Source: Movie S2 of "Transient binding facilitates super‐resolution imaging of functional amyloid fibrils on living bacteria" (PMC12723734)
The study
The authors use the dye Nile blue to image curli, extracellular amyloid fibrils made mainly of the protein CsgA, on living Escherichia coli. Nile blue is fluorogenic: dim in water and brighter in a nonpolar environment, such as when bound to amyloid.

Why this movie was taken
It is raw data for pixel-by-pixel analysis of intensity fluctuations (super-resolution optical fluctuation imaging and imaging fluorescence correlation spectroscopy). Strain MC4100 (not a curli-deletion mutant) was grown as a biofilm on agar, partly dispersed and placed on an agarose pad. Nile blue (5 µM) was added to the cells just before imaging, none to the pad. Single panel, greyscale: epifluorescence under 640 nm excitation, brighter meaning more Nile blue signal; cells are not separately marked. Exposure 2.5 ms per frame (400 frames per second), played ten times slower at 40 frames per second; the file's 300 frames are a subset of a 90 s recording. No clock is printed. Scale bar 2 µm.

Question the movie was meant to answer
How is Nile blue fluorescence distributed around the cells, and how does it vary over time from place to place?

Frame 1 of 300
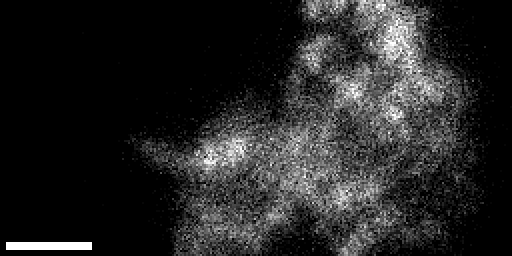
A fragment of *E. coli* biofilm is held together, probably in large part, by curli. In work on other *E. coli*, cells secrete unfolded CsgA through the outer-membrane pore CsgG, and CsgB on the surface nucleates it into cross-β fibrils that tangle into a matrix around and between cells. Nile blue stays dim in water and brightens when it settles into a nonpolar site such as an amyloid groove. If dye molecules exchange between fibril and solution, each binding and release should make the local signal flicker. The 400-frames-per-second recording probes that flicker, along with dye movement and photophysics.

At this first moment the dye has already reached the fragment and is bound unevenly. Signal fills a mass several micrometres across, with brighter patches roughly half to one micrometre wide, while the surrounding medium is almost dark, as expected of a fluorogenic dye. The patches probably mark denser or overlapping fibrils, and the dimmer pockets between them may be cell bodies or sparse matrix. A tapering strand reaching outward from one edge could be a fibril bundle. Membrane-bound dye could also contribute, since cells are unmarked and no curli-deletion control is shown. Pixel-scale speckle at 2.5 ms is largely photon noise, so one frame cannot reveal binding dynamics.

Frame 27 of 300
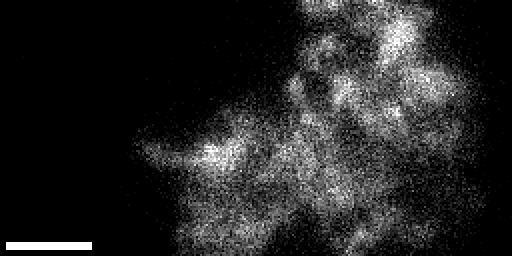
The curli-rich matrix keeps its layout over about 65 ms (if the frames are consecutive) while the dye signal on it flickers from spot to spot. The outlying strand stays joined to the bright patch at its base and its shaft holds its line; its faint outer end brightens at slightly different points, so its curvature seems to vary without showing that fibrils bend. Inside the fragment, a dim pocket becomes clearer by the tenth frame and persists, while signal fills a diagonal band from the patch beside it toward a compact spot that barely moves.

The clearest single event lies about 1 µm from the strand's base, on a thin arc of matrix at the fragment's edge. A focus about 0.27 µm wide appears at frame 18 and is gone at 23, some 12 ms later. An abrupt rise and fall at one site is what one or a few Nile blue molecules would give by binding, then leaving or going dark; a fibril drifting through focus should fade in and out. Overall signal shows no trend, so neither net dye uptake nor bleaching is evident yet.

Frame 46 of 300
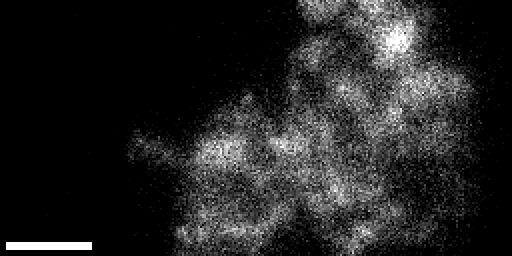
The curli-rich network holds its layout while dye signal rises in one part and falls in another. Over about 48 ms (if frames are consecutive), the brightest matrix, where the fragment runs out of the field, changes from an elongated patch to a compact, brighter focus and stays that way. Less than 2 µm away, the compact spot sharpens around frames 37–40, then dims without shifting sideways, as the adjoining diagonal band fades too. These opposite changes argue against uniform focus drift, bleaching or dye uptake. Because the spot brightens and dims in place, gain and loss of emitting dye on fixed fibrils is the simplest cause, though small movements in depth are not excluded.

Between the strand's base and the fragment's centre, a patch brightens within a frame or two at about frame 45. The strand's link to the fragment grows faint, while its shaft stays where it was. Near its base, signal increasingly outlines a dim pocket roughly a micrometre wide, possibly a cell body edged by matrix, or simply a gap between fibrils.

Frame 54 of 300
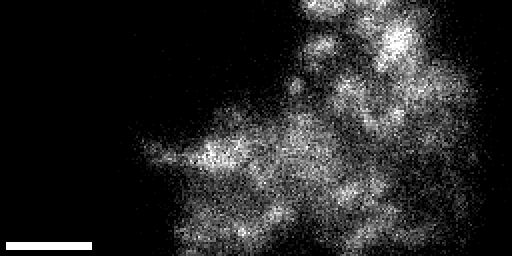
The curli-rich network loses dye signal in one place and regains it in others within about 20 ms (if frames are consecutive). The patch between the strand's base and the fragment's centre, which lit at frame 45, declines over several frames into a diffuse haze by frames 53–54, while the bright patch at the strand's base holds. Bound dye there has probably left or gone dark a few molecules at a time; fibrils moving out of focus would be the alternative.

The diagonal band and spot that had faded reappear by frame 49, and by frame 54 form a curved ridge around a dim pocket in the same place as before. That recovery argues against bleaching and fits fresh dye lighting the same fibrils. Two small foci at the fragment's edge also sharpen late.

The strand's link to its base brightens again as its faint outer end dims, so the earlier faint link was not detachment but a stretch briefly poor in emitting dye. The larger pocket below its base persists, consistent with, but not proof of, a cell body.

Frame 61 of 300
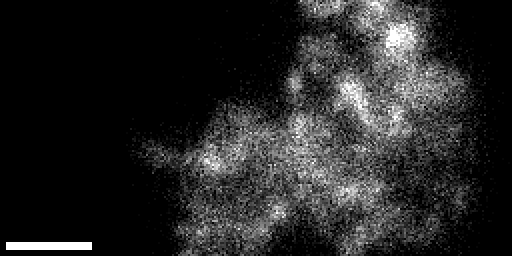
The curli network's ridge lights up along one limb as the base of the outlying strand dims, over about 18 ms (if frames are consecutive). The ridge's outer end, the one beside the edge pocket, brightens by frame 56, and by frames 60–61 this end and the diagonal band form a straight bar over a micrometre long, while the limb at the opposite tip becomes less distinct. Each part changes without leaving its place, so more bound, emitting dye along that limb explains the bar better than fibrils drawing together.

The strand's base patch dims and spreads by frame 59, leaving a smaller focus within a haze by frame 61, and the strand blurs but does not leave. A chance fall in dye load would look like this, and nothing shows the anchoring fibrils giving way. At the fragment's edge, a small focus beside the pocket is brightest at frames 55–56, and the patch next to it persists through frame 59, then blurs, while the brightest matrix stays compact. Such independent local changes again rule out uniform focus drift or bleaching as the main cause.

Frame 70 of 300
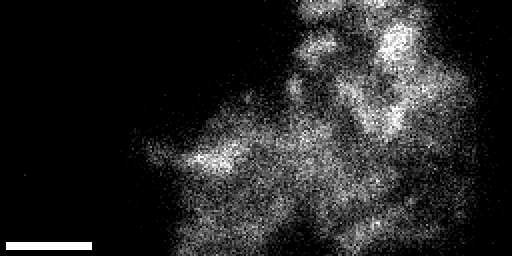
The curli network regains dye signal where it had just lost it. Over about 22 ms (if frames are consecutive), the matrix at the strand's base regathers from haze into a bright band over a micrometre long, in line with the strand and in its old position. The anchor therefore did not fail, and its dimming is best read as a passing loss of emitting dye.

In the curved ridge, the bar's outer end, brightest at frame 61, dims, while the bend and opposite limb strengthen by frames 67–70, restoring a V around the dim pocket. The bar was thus a passing state of this ridge. Dye leaving or going dark at one end while more lights the other would produce this change on motionless fibrils; tilting through focus is possible but nothing requires it.

The edge patch beside the pocket condenses by frames 63–64, loosens by 67, then returns as a short band, while the fragment's centre fades into haze. Signal returning to the same places suggests a lasting scaffold that is repeatedly relabelled, with no sign of disassembly.

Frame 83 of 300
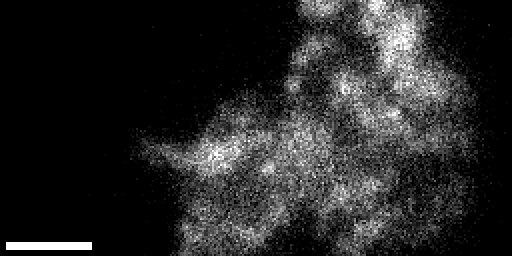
The curli ridge lights up again at its outer end, reversing the shift seen by frame 70. Over about 32 ms (if frames are consecutive), that end condenses into a compact spot by frame 74 while the limb toward the bend fades; the limb partly returns by frames 77–79, but the V stays weaker at frame 83. The spot forms where the end already lay, so a changing load of emitting dye explains it without moving fibrils.

The outlying strand looks hooked at frames 72–74, when its faintest outer tip is lit, and straighter at 81–83, when signal lies mainly along its shaft. The shaft keeps its line, so this is mostly a change in which stretch is lit; bending of the dim tip remains possible. The dim pocket between the ridge and the fragment's edge holds its place, consistent with a cell body or a lasting gap.

A focus about 0.24 µm wide appears beside the strand's base within one frame, at frame 83. That sudden, diffraction-limited onset favours a dye-binding or blinking event over a fibril segment drifting into focus.

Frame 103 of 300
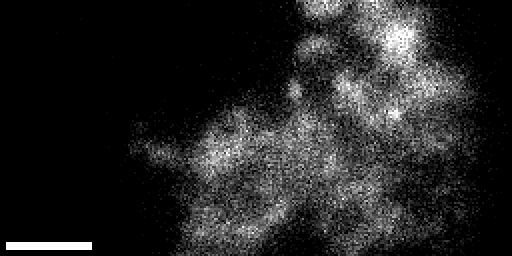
The curli network keeps its layout as its dye signal fluctuates around it, and its brightest region slowly condenses. Over about 50 ms (if frames are consecutive), the brightest matrix stays an elongated patch until about frame 93, becomes rounder by frame 96 and is nearly circular, about 0.4 µm across, at frame 103. More emitting dye at its centre and less at its margin would do this, though fibril packing cannot be excluded.

The ridge cycles again. Its V is clear at frame 86, its outer end tightens by frame 96, and then that end dims as the tip of the opposite limb sharpens at frame 103. Each part changes in place.

The strand's base tightens around frames 90–96, then spreads, while the strand persists with a fainter link. The small focus beside it lasts through frame 85 and is gone by 86, about 7 ms after it appeared. On the edge arch another focus, about 0.26 µm wide, switches on at frame 84 and off at 87. Such brief, full-contrast steps at fixed points fit individual dye molecules, or a few, binding and leaving or blinking.

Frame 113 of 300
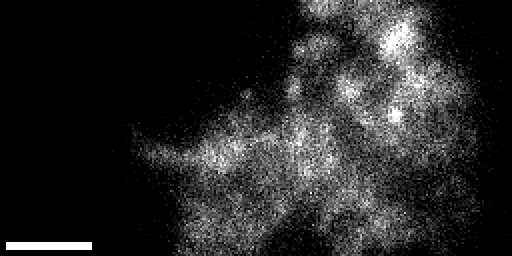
The curli ridge becomes two bright ends with little signal between them. Over about 25 ms (if frames are consecutive), the ridge forms a continuous curve at frame 105, breaks into separate foci at its bend and opposite tip by frames 106–108, and blurs by frame 111. At frame 113 its outer end and opposite tip are both compact, about 1.2 µm apart. The ends have not shifted, so the stretch between has probably lost emitting dye while the ends gained it; arching out of focus would look similar but is not needed.

The outlying strand's faint link fills in by frame 110 and its outer tip lights up, again showing that it stayed attached. Meanwhile the band below its base dissolves into haze, leaving the dim pocket there poorly outlined. A pocket can lose its outline simply because the surrounding fibrils hold less dye for a moment, so this decides little between cell and gap. The brightest matrix stays bright but becomes elongated again, so its rounder form did not last.

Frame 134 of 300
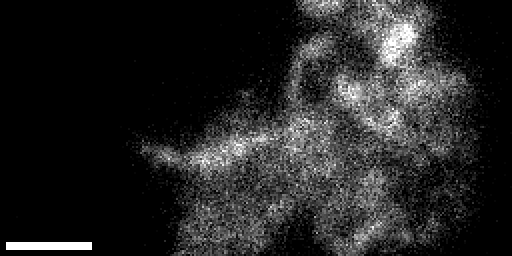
The curli network is lit along several extended bundles at once. On the fragment's edge, two foci that looked separate become joined: a link shows faintly at frame 120, is lost to a compact focus at frames 124–127, then returns by 131 and forms a thin, continuous arch at frame 134. Those foci probably belong to one bundle or cell outline whose stretches are lit at different moments; the focus itself is only about 0.2 µm wide and lasts some 10 ms, as expected of one or a few dye molecules. The arch encloses the lasting dim pocket, about 0.8 µm long. That suits fibrils or membrane-bound dye around a cell, but also a gap in the mesh.

The strand's base tightens by frame 120, spreads by 127, then fills a narrow band about 2 µm long. Enough dye along the bundle at one moment would reveal its full length without any fibril moving. The ridge's middle also regains signal, restoring the V, so its earlier fading was not lasting. The brightest matrix stays bright though slightly elongated.

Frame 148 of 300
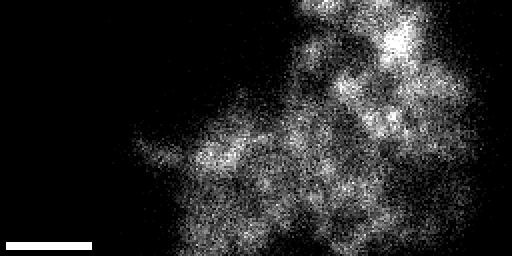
The curli network's extended bundles lose their continuous dye signal within about 35 ms (if frames are consecutive), so the view at frame 134 was a passing one. The arch around the dim pocket fades by frame 136, partly returns by 141, and by 148 is mainly a compact focus with a faint limb. The band at the strand's base shortens into a broader patch, while the strand dims but remains. All of these return to places that were lit before.

Beside the dark notch, a diffuse patch at frame 136 weakens, then a spot about 0.35 µm wide jumps up at frame 141, is fading at 142 and is gone by 143. So short a flash favours a burst of dye binding or emission over a fibril segment crossing focus. The fragment's centre also tightens at frames 139–141, then disperses into several weak foci.

The ridge's outer end brightens at 139, fades at 141, and its V returns by 148, again without lasting loss. The brightest matrix stays condensed.

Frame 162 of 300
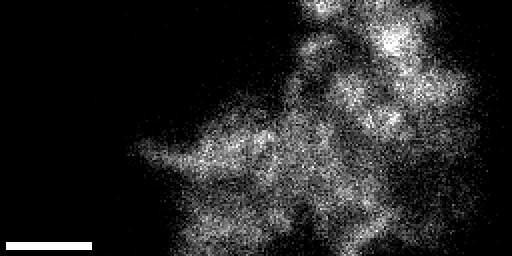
The curli network keeps its densest part steady while thinner bundles around it are lit and dimmed, over about 35 ms (if frames are consecutive). The brightest matrix stays about 0.3–0.4 µm by 0.4–0.5 µm and keeps nearly the same brightness; its link to the neighbouring patch, on the side away from the strand, becomes clearer by frame 162. A region holding many dye molecules should fluctuate least in proportion, because single arrivals and departures matter less there.

The ridge's limb weakens around frame 153 without vanishing. Its bend and opposite tip later regain definition, but its outer end returns as a broader, dimmer patch, as expected if emitting dye there is spread over several sites rather than gathered at one. Meanwhile a diagonal bundle beside the notch sharpens by frame 153 and persists, over a micrometre long.

The strand's link fills in as its base is lit along a longer, dimmer band, again showing continuity. The dim pocket near the edge also persists, but cell or gap remains unresolved.

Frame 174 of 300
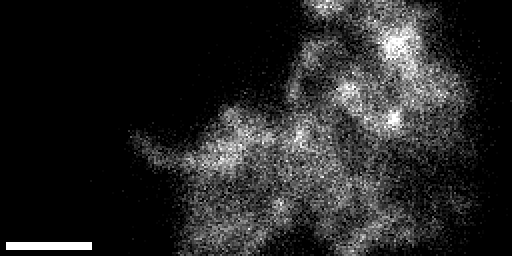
The curli ridge regains its definition within about 30 ms (if frames are consecutive). Its opposite tip, broad at frame 162, narrows to a bright spot by 168; at 168–170 a limb runs to it from the outer end, and by 172–174 that end is compact too while the limb softens. Both ends keep their places, so the change is best read as dye signal gathering at a few sites and thinning between them.

Where the strand joins the fragment, a focus about 0.3 µm wide builds up at frames 163–165, holds for about 20 ms and drops back at 172, without travelling. One or a few dye molecules binding and then leaving or going dark fit this better than fibrils stacking at a hinge. The strand then looks hooked as its outer tip is lit, and its base is a broader patch.

Beside the notch, a small spot flashes at frame 172 and weakens by 174, within about 0.1 µm of the frame-141 spot, which suggests a favoured binding site. The brightest matrix changes little, with no overall loss suggesting bleaching.

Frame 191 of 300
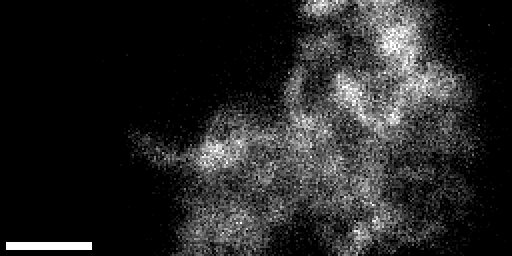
The curli ridge is lit along its middle and appears continuous with neighbouring matrix over about 42 ms (if frames are consecutive). The stretch between its two compact ends strengthens from frame 180 and forms a firm limb about 1 µm long by frame 191. The brighter end loses its dominance, while a second limb runs from it toward the brightest matrix. The V is therefore probably the most often lit part of a longer, looped bundle, although fibrils merely overlapping in projection could look similar.

The strand's base stays a band until frame 185, then gathers into a focus near the junction as the strand dims but stays joined. More dye emitting at the base and less along the strand explains this without fibrils shifting.

Around the edge pocket, the arch is lit again by frames 185–188, then loses definition at its top while one side sharpens. Its return along the same path supports a lasting structure, but still does not establish a cell inside.

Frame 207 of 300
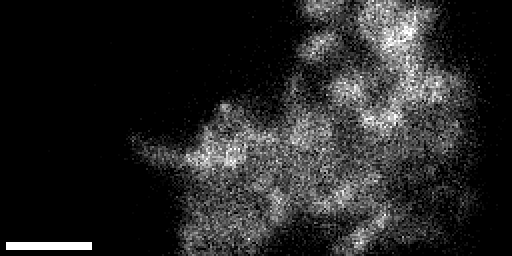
The curli ridge loses its continuous limb again within about 40 ms (if frames are consecutive), but its bend stays lit. The limb thins from frame 196, and by 207 a broad patch at the outer end is separated from a compact band at the bend. The second limb toward the brightest matrix is clear at 202–204, which supports a looped bundle whose sections carry different dye loads at different times.

Above the strand's base, a small focus is faint at frame 196, full at 197 and still there at 207. It lies within about 0.1 µm of the focus seen at frames 18–22, is about 0.25 µm wide and hardly moves. A step to full brightness within one or two frames points to dye binding at a favoured site, probably one molecule or a few, that now stays for at least 25 ms. The base meanwhile spreads from a focus into a band continuous with the strand.

Near the notch, the diagonal bundle sharpens, and a spot beside it at frame 204 extends into a roughly parallel band by 207. The edge arch completes at 196, one frame after a brief flash at its top, then breaks up again.

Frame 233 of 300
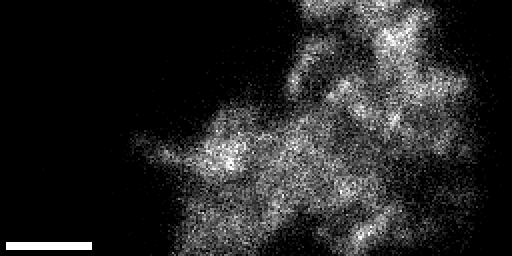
The curli network gives one of its clearest dye events over this 65 ms (if frames are consecutive). Above the strand's base, the small focus that lit at frame 197 persists at a near-constant level; at frame 216 a curved limb is also lit, joining it to the base around a tiny dim pocket. By 220 the limb has faded while the focus stays compact, and at 221, one 2.5 ms frame later, the focus is gone. It lasted about 60 ms and wandered by only some 20 nm. A fibril loop swinging through focus should blur and fade gradually; one dye molecule, or a small cluster, leaving or going dark fits the single-step loss.

Around the edge pocket, the arch strengthens into a thin, continuous arc at frames 224–229 and is still lit at 233. The ridge forms a connected U at 220 with its bend brightest; that bend builds up from about frame 205, then drops sharply at 226–227, leaving a diagonal limb with a separate spot by 233.

The strand's base tightens at the junction at 211, spreads, then regathers farther inward by 224, while the strand stays joined. Overall signal shows no clear loss, again arguing against substantial bleaching.

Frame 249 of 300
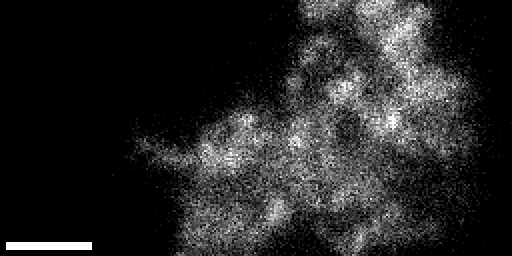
The curli network lights the arc of matrix above the strand's base again, but at a different point. A focus is faint at frame 246 and clear at 249, joined to the base by limbs around a small dim pocket. It lies about 0.6 µm from the focus lost at frame 221, so it is another stretch of the arc gaining dye, not the same loop returning. Over the same 40 ms (if frames are consecutive), the compact base lengthens by frame 241 and then loosens.

The edge arch shows a faster event. Its signal rises at frames 234–235 into an intense focus about 0.3 µm wide at 236, with a smaller bead beside it; the focus is still bright at 237 and gone at 238, when a smooth arc is left in the same place. A flare of about 10 ms that ends within one frame, with little sideways movement, is best explained by a burst of bound-dye emission, though a segment briefly turning end-on is not excluded. The arch later dims and fragments.

The ridge fades by 241, then returns by 249 with both ends compact, again without lasting loss.

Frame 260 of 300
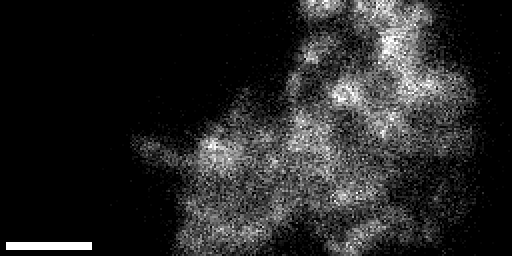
The curli ridge is lit evenly along its length and then mainly at its ends, within about 27 ms (if frames are consecutive). Its two compact ends at frame 249 give way by frame 253 to a straight bar about 1.4 µm long. The limb thins at 255 into a V and fades by 258, leaving the ends, with the outer one brightest at 260. Nothing in the ridge shifts position, and its middle and ends do not consistently trade signal across these cycles, so separate dye fluctuations along a fixed bundle explain the shapes better than a bundle bowing through focus.

The arc above the strand's base loses definition by frame 251, while the base draws into a compact focus near the junction by 256–260, and the strand stays joined. In the fragment's centre a spot flares briefly at frame 251.

On the edge arch, a narrow bead lasts through frames 252–256, fades at 258 and flickers back at 260–262. It lies within about 0.1 µm of the frame-236 flare, which suggests a favoured dye site occupied repeatedly.

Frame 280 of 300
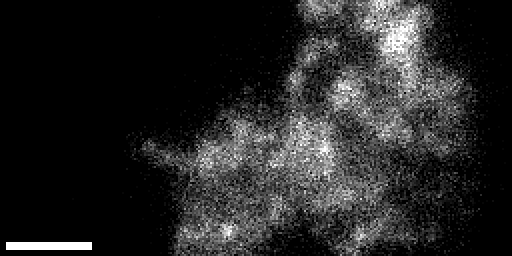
The curli network's brightest part becomes compact again as its neighbour dims, over about 50 ms (if frames are consecutive). The brightest matrix is elongated and linked to the patch beside it, away from the strand, until about frame 270, then is a shorter, brighter focus by 273–277 while that patch grows diffuse by 280. A rise in emitting dye at one place and a fall at the other would do this; fibrils packing together is possible but not shown.

The ridge's outer end flares at frames 274–277. A limb reaches from the bend toward the brightest matrix through frame 270, then a limb to the compact outer end emerges by 273 and persists, which supports a looped bundle lit in sections.

The strand's base spreads from a focus into a band by frame 270, then into looser patches, with the strand still joined. The edge arch shifts from beads to a nearly continuous curve. On the strand's side of the notch, matrix that had brightened gradually since about frame 260 condenses into a sharp spot at 279–280, probably dye gathering at one site.

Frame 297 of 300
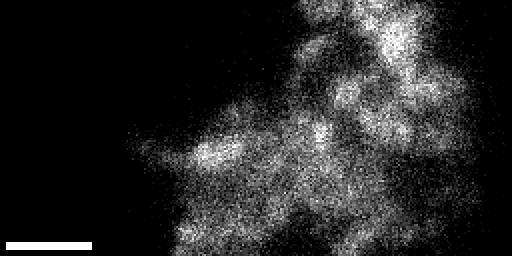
The curli network keeps its familiar layout, with no sign of breaking apart. Over about 42 ms (if frames are consecutive), the ridge's outer end stays compact while a thin limb toward the brightest matrix shows at frame 286, weakens, and returns at 297. With the limb through the bend, it now nearly surrounds a dim pocket about half a micrometre wide. That strengthens the looped-bundle reading, although overlapping fibrils could look similar.

The edge arch fades by frame 294, then its top returns alone as a short rod, so its sections gain and lose dye separately. The strand's outer tip stands out as a small bead at 286–289, which makes it look hooked, and the strand dims while its base brightens into a band over a micrometre long.

The spot on the strand's side of the notch stays in place through frame 286 and is gone by 287, about 20 ms after it sharpened, as expected of dye leaving or going dark. In the fragment's centre a spot about 0.2 µm wide flashes at 286, and one returns at the same site from 296. The brightest matrix remains strong, so substantial bleaching is not evident.

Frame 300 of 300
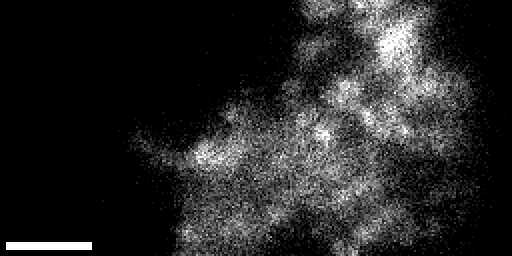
The curli network changes little in layout over about 7 ms (if frames are consecutive), while its finer parts keep flickering. The rod left from the edge arch fades to frame 300, while the brightest matrix tightens and brightens, so neighbouring parts again change in opposite directions, arguing against uniform bleaching or focus drift. The spot in the fragment's centre stays bright. The ridge's limb breaks into foci about 0.25 µm wide at frame 299, one of which peaks for that frame alone; by 300 the one near the bend stands out. The limb that nearly closed the ridge's pocket at 297 is less distinct, so that loop remains tentative.

The strand stays joined as its base shortens. Across the clip, the layout hardly changes and no part visibly travels, while single foci switch on and off within a frame or two at fixed points. Brighter places also fluctuate in proportion to the number of emitting molecules they would hold. Nile blue binding, release and blinking on a nearly still scaffold therefore explains most of the change; fibril movements of some tens of nanometres, or in depth, could still contribute.

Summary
Curli are extracellular CsgA amyloid fibrils, and Nile blue brightens in nonpolar sites such as their grooves. The dye therefore probably reveals much of this *E. coli* biofilm fragment's matrix, although membrane-bound dye may contribute. If frames are consecutive, the clip spans about 0.75 s.

Over that time the fragment held its layout while its dye signal changed within milliseconds to tens of milliseconds. An outlying strand, probably a fibril bundle, stayed joined to a base that brightened and dimmed. A ridge showed a V (frame 70, about 0.17 s), separated ends (113, 0.28 s), a bar (253, 0.63 s) and again compact ends (260, 0.65 s), all in one place. An arch around a dim pocket was lit at frame 134 (0.33 s), fragmented and returned. Small foci switched on and off in steps: one above the strand's base stayed for about 60 ms (frames 197–220), another on the arch for about 10 ms (234–237). These are the marks of Nile blue binding, leaving or blinking on a nearly still scaffold. Fibril motion was not demonstrated; local movement much above about 50 nm would probably have shown. Total signal did not fall, so net bleaching and disassembly were not evident.

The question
The movie answers this largely. Nile blue signal is concentrated in an uneven, micrometre-scale matrix with bright patches, thin bundles and dim pockets, while the surrounding medium stays nearly dark (frames 1, 70, 148, 233 and 300). Its arrangement around cells remains unclear because cells are unmarked.

Signal varies locally: each fluctuation spreads over about the optical resolution, roughly 0.3 µm, and half of its correlation is lost in about 15 ms. Variance rises in proportion to mean signal, as expected for many independent emitters, so the densest matrix fluctuates least in relative terms. The ridge (113, 253, 260), the edge arch (134, 148, 236) and the focus above the strand's base (18, 197, 221) show this by eye. The movie cannot separate dye binding from blinking, or prove that all signal is curli; dye titration and a curli-deletion control are needed.

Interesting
1. Foci jump on and off at fixed points, as at frames 18–22, 83–85, 197–220 and 234–237, each only about 0.25–0.33 µm wide. They are probably single Nile blue molecules or a few; I am fairly confident of dye, less so of binding rather than blinking. If binding, on-rates should scale with dye concentration while lifetimes do not; if blinking, both should depend on excitation power. It matters because this is the fluctuation that the pixelwise analysis needs.

2. Some sites light up repeatedly: beside the notch at frames 114, 141 and 172, on the arch at 236 and 252–256, and above the strand's base at 18 and 197. They may be favoured binding pockets or fibril crossings; confidence is moderate. Mapping event positions over the full 90 s against chance would test it.

3. A dim pocket about 0.6 by 0.8 µm beneath the edge arch keeps its place and darkness throughout. It may be a cell wrapped by curli or a mesh gap; I am unsure. A cytoplasmic fluorescent protein would locate cells, and *csgA* deletion would test whether the arch requires curli.

